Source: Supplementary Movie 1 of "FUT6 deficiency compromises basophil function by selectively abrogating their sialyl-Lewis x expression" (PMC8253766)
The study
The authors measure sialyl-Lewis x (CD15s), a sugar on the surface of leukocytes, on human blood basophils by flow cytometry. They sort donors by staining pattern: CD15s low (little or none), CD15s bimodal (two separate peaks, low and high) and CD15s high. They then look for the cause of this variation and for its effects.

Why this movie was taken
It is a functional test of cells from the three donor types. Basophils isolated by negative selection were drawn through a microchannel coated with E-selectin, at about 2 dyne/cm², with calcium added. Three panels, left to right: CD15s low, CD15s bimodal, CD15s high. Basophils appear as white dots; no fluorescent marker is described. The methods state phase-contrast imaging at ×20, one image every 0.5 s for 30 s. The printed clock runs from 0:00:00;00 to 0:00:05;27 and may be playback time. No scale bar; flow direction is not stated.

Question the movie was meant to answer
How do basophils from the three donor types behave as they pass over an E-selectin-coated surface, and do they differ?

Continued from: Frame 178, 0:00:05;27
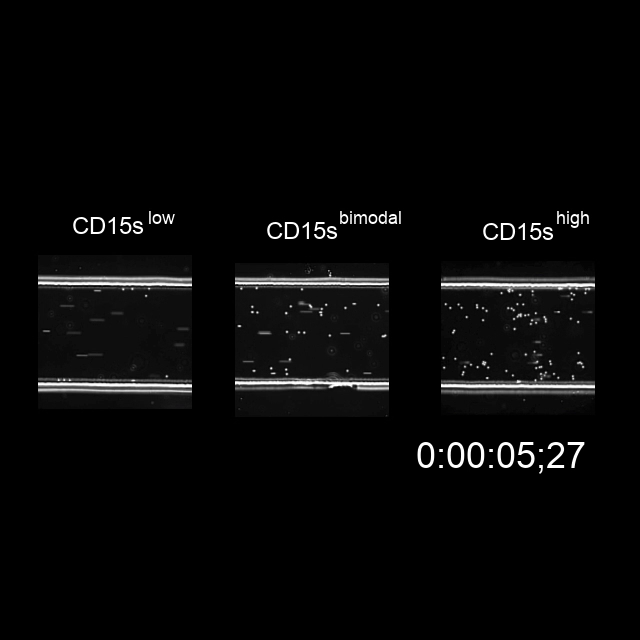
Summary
Basophils slow down on E-selectin when short-lived bonds, thought to be to sialyl-Lewis x, re-form about as fast as flow breaks them. CD15s-high basophils were attached from 0:00:00;00 to 0:00:05;27 (about 30 s if the clock is compressed playback) and nearly all rolled downstream, typically one cell width every five to six seconds and about five in all, in every part of the channel. Free cells near the wall moved some hundreds of times faster. Slow, persistent rolling is typical of E-selectin (PMC5663538). Rolling went by steps and rests, clearest in a cluster in the lower part of the channel between 0:00:00;00 and 0:00:05;00.

Bimodal basophils were attached in smaller numbers, but those attached, such as the row of three, rolled at the same median speed as CD15s-high cells and mostly persisted. A few were released, for example before 0:00:01;17, and others were newly caught. Most cells that vanished between images were passing. CD15s-low basophils kept turning over as dashes and streaks, apart from a few beside the edges. Some of these never moved, but one just above the lower edge rolled about six cell widths, mainly after 0:00:03;28.

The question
The donors' basophils differ chiefly in how many are held. Roughly 50 to 60 CD15s-high cells roll in view, about 20 bimodal cells roll alongside many that pass, and fewer than ten CD15s-low cells are retained, only a few of them moving like rollers. Frames 0:00:00;00, 0:00:01;17 and 0:00:05;27 show the contrast, and 0:00:01;24 shows stepwise rolling. Equal speed but different numbers fits two kinds of cell in the bimodal donor, though no label identifies them.

The movie answers clearly for the behaviour of these three samples, but only partly for the cause. It shows one channel per type, with no E-selectin block or calcium removal. Prior accumulation is unknown, but passing cells were no fewer in the CD15s-low channel than in the CD15s-high one, so poor supply is an unlikely reason for its low retention. Sampling every 0.5 s misses very brief tethers.

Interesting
1. In the CD15s-high channel, the lower cluster travelled about 12 cell widths against a median of about five, overtaking a single cell, and a second group also ran into a single cell. Aggregates may feel more drag per bond. Sure of the motion, but only two groups, and the fastest single cells came close. Track many singles and clusters at several shear stresses.

2. Held CD15s-high cells leave an empty strip just below the channel's midline although free cells cross it, and held bimodal cells leave a similar strip. Uneven coating or upstream delivery could explain this better than donor type. Sure of the pattern, unsure of the cause. Map E-selectin by antibody and repeat in a wider channel.

3. In the CD15s-low channel, a short row by the lower edge stays in place throughout, which suggests non-specific sticking, whereas a few other retained cells creep or roll as in the other donors. A small E-selectin-binding minority is therefore possible. Fairly sure of the motion. Test with EDTA, E-selectin-blocking antibody and an uncoated channel.

